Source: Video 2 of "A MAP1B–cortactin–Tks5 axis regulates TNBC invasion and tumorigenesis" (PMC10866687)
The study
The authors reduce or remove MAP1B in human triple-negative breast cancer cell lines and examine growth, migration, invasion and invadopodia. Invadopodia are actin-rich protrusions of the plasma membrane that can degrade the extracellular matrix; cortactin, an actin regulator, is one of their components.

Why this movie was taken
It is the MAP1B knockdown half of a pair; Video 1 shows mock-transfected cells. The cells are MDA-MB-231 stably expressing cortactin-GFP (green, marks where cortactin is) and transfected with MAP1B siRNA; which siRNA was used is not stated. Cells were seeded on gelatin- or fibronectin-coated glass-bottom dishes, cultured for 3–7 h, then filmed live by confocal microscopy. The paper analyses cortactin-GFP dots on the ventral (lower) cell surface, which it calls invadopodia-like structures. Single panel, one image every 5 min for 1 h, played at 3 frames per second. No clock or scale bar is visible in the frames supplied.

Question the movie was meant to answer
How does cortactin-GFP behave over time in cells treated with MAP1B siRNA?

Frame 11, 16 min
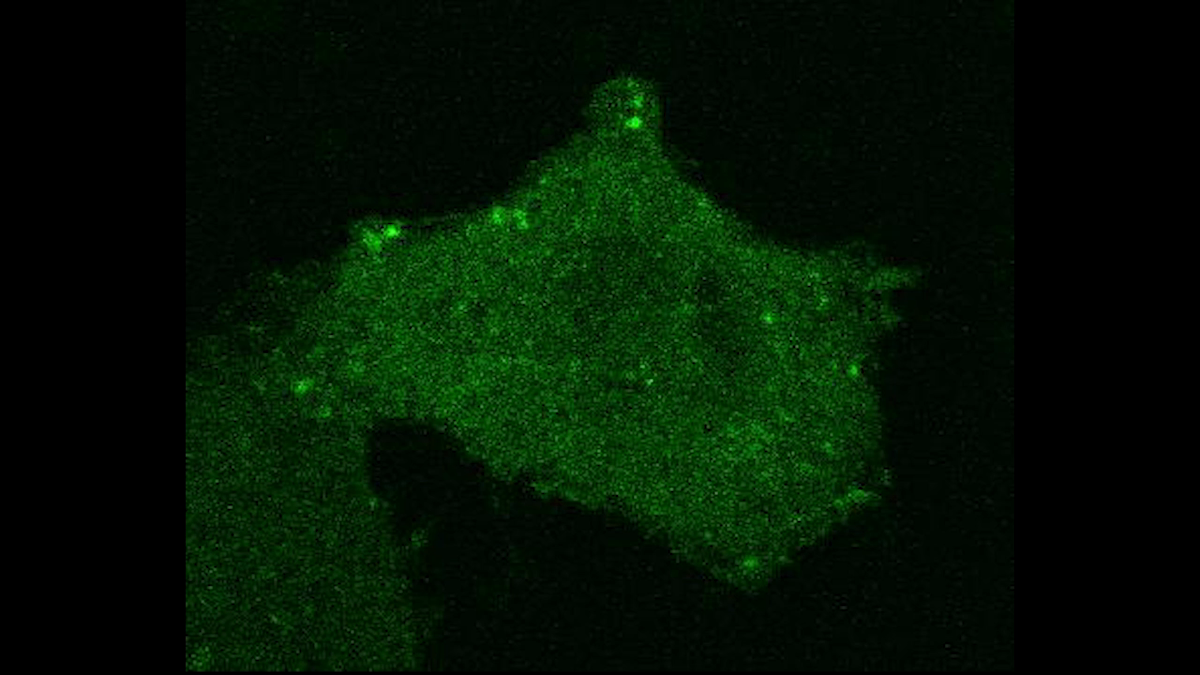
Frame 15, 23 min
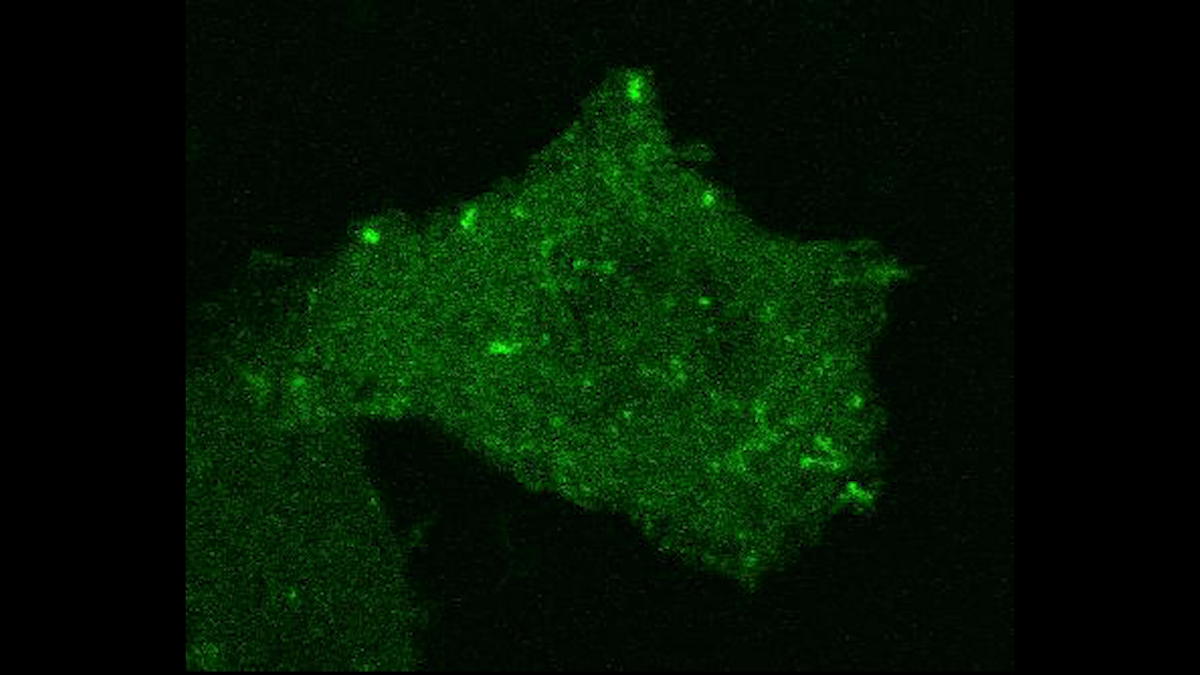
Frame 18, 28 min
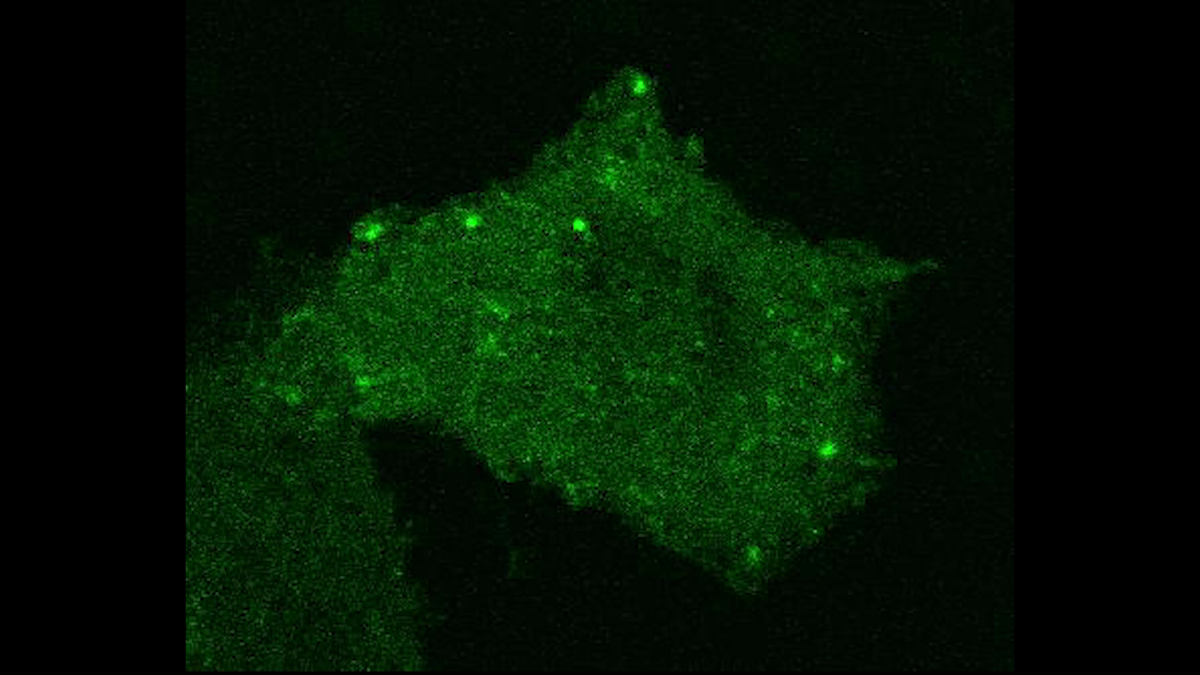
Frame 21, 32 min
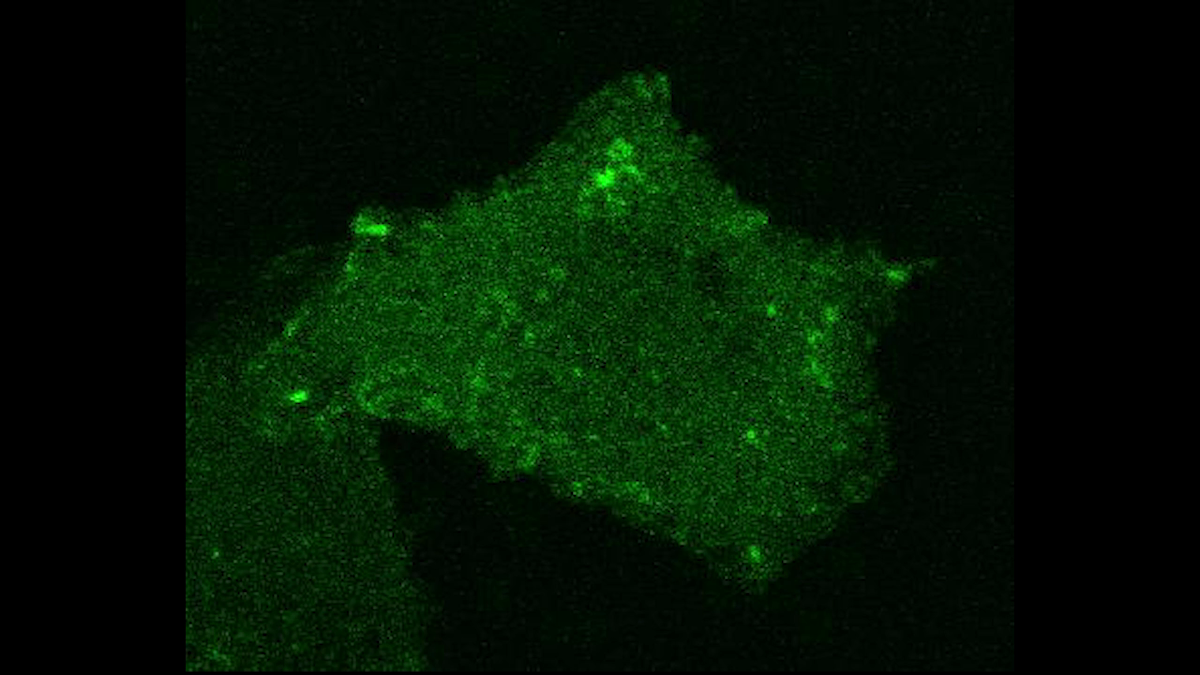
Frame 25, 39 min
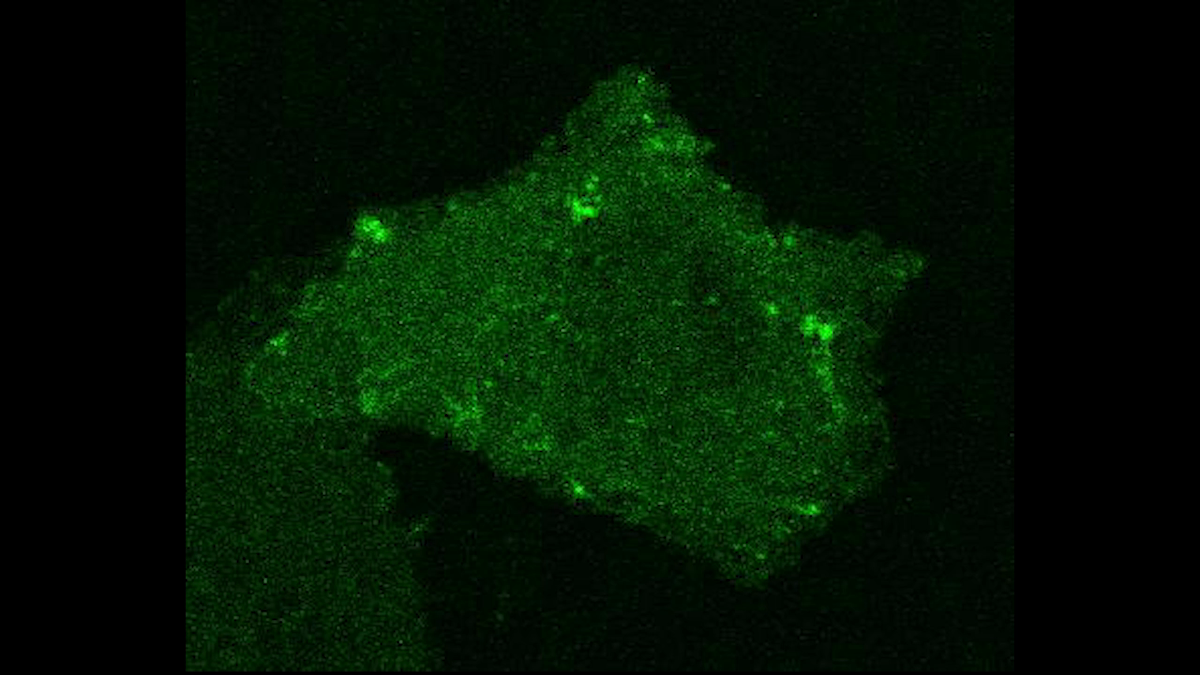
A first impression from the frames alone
One ventral cortactin site dims and re-brightens in place instead of being replaced elsewhere. Seen: a dot lies at nearly the same place at 16 min and from 28 to 60 min. It is brightest at 44-49 min, faint at 55 min and clear again at 60 min, while most other ventral dots are not found again. Established: cortactin cycles on branched actin, and invadopodia can last minutes to hours. Inference: a lasting scaffold (adhesion, clathrin plaque or invadopodial core) may outlive its cortactin and recruit it repeatedly. If so, MAP1B loss could leave sites in place but make their actin supply intermittent, and cortactin lifetime would underestimate site lifetime.

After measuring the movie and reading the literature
One knockdown dot stays put and fluctuates
In one cancer cell treated to lower MAP1B, a single cortactin dot stayed at about the same place for at least 40 minutes while its brightness fell and rose, but long-lived dots in the one control cell do this too, so it is not evidence of an effect of losing MAP1B.

What cannot be tested comes first. There is one knockdown cell and one control cell, cortactin is the only marker, and images are 5 min apart. Whether a scaffold lies beneath the dot, whether it is an invadopodium, and whether MAP1B matters to its fluctuation are all untested.

The first reader's observation holds, for one dot. The movie contains 12 images, labelled 0-55 min in Fig. 3F. Beside the dim central area a dot appears at 15 min and is above background in all nine images to 55 min, the only interior position in the cell that is. Its place is constant to about one dot width; it shifts 4 px between 35 and 40 min as it brightens. Net intensity reaches 145 at 40 min, is 124 at 45, falls to 44 at 50 and recovers to 79. Other dots do not dim at 50 min, and this one is narrower rather than blurred. The weak 20-min image is broader and could be blur.

The interpretation does not follow. No cortactin-free interval was seen after 15 min, so a hidden scaffold is not needed. The control does the same: 10 of 25 long-lived sites dip by half or more and recover, or 4 of 9 counting only well-separated ones. One isolated control dot falls from 164 to 16 and returns to 148 in place. Return after complete loss is not above a displaced-position null in either cell. With one long-lived knockdown site there is no rate to compare.

What does differ between the two cells is how many sites last. In the knockdown cell 68 of 76 tracks occupy a single image; in the control 61 of 112 last longer. That is the paper's own conclusion. Weak persistence at other knockdown sites shows at a looser threshold (18 of 154 at lag 1 against 2.4% expected), so this dot may be the extreme of a range.

The most economical reading, at about 65%, is an occasional lasting site that fluctuates as control sites do; succession of close neighbours is the main alternative. The paper plots such exceptions, with three of 31 knockdown dots near 95, 135 and 250 min, but does not describe this dot's dip. In-place intensity oscillation is known at podosomes, and cortactin is also found in clathrin plaques. What remains is one example of a known kind, and an untested caution that threshold-based lifetimes may split a fluctuating site. Faster imaging with Tks5 on fluorescent gelatin would decide it.

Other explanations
1. Lasting scaffold repeatedly recruiting cortactin (first reader; about 12%). For: recurring place. Against: no marker; signal stays above background at 15-55 min so no cortactin-free gap was seen; fully off-then-on return is not above the displaced-position null in either cell (knockdown 2 of 30 sites, 0.067 v 0.092; mock 11 of 50, 0.220 v 0.246). These are small samples and do not exclude a scaffold at this dot.

2. MAP1B loss makes the actin supply intermittent (about 3%). Against: 10 of 25 (isolated 4 of 9) control sites do the same; one knockdown site cannot give a rate.

3. Two or more neighbouring or successive dots (about 15%). For: 4-px step at 35-40 min, weak and broad at 20 min, 5-min gaps. Also short-term clustering exists: leaving this site out, knockdown dots still recur at lag 1 in 5 of 74 cases against 1.7% expected, though 0 of 62 at lag 2 (z>8). Against pure chance: the only position detected in all nine images.

4. Focus, drift or bleaching as the whole explanation (about 5%). Against: field unaffected and dot narrower at 50 min. Local membrane height change cannot be excluded; the 20-min broadening fits it.

5. Clathrin structure, adhesion or vesicle instead of an invadopodium: cannot be told from cortactin; not an alternative to the fluctuation.

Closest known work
Nearest: PMC10202956 (opened by passages): actin-core and vinculin intensity at individual dendritic-cell podosomes oscillates in place over minutes. Same: brightness fluctuates at a lasting site. Differs: podosomes, other markers, periodic. Left as new: only one cortactin example in a MAP1B-depleted breast cancer cell.

PMC10866687 (source, opened by passages): same movie; long-lived knockdown outliers plotted, fluctuation not described.

PMC8786978 (opened by passages): simulation of repeated invadopodium protrusion-retraction, citing experimental cycles.

PMC4103095 (opened by passages): automated lifetimes of LifeAct puncta, with many short and some >1 h; no dips or returns in the passages read.

PMC5099927 (opened by passages): Tks5 arrives after cortactin and stabilises precursors; relevant to mixed failing and stabilised sites.

PMC5388532 (opened by passages): Tks5-GFP invadopodium lifetime 16.7 v 65.9 min on p27 loss; no same-site recovery in the passages read.

PMC10006204 (opened by passages): invadopodia last minutes to hours, with rapid cortactin exchange.

PMC5511353 (opened by passages): cortactin in clathrin pits and plaques, so identity is open.

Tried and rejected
Second candidate near (712,297): bright at 20 min, near background at 25-30, visible at 35-55, but in a low-background area with several-px raw jumps; not counted.
Knockdown recurrence: 10 of 80 at lag 1 and 4 of 45 at lag 4 (z>8). Without site 1 these become 5 of 74 and 1 of 42 (nulls 1.7% and 1.2%). At the looser z>6, recurrence without site 1 still exceeds null (18 of 154 at lag 1, 2.4% expected; 6 of 96 at lag 4, 1.6%), so weak persistence at other sites is possible. Mock: 220 of 332 at lag 1, null 8.0% (all).
Off-and-on recurrence: not above null in either cell.
'Stationary within 2 px' and 'seven mock dots detected through all 12 images', from my first draft, were too strong: fitted x range is 5.9 px, and five of the seven were detected in every image. These five serve as the positive control for tracking.
Mock sites b and c lie in crowded clusters and are weak evidence.

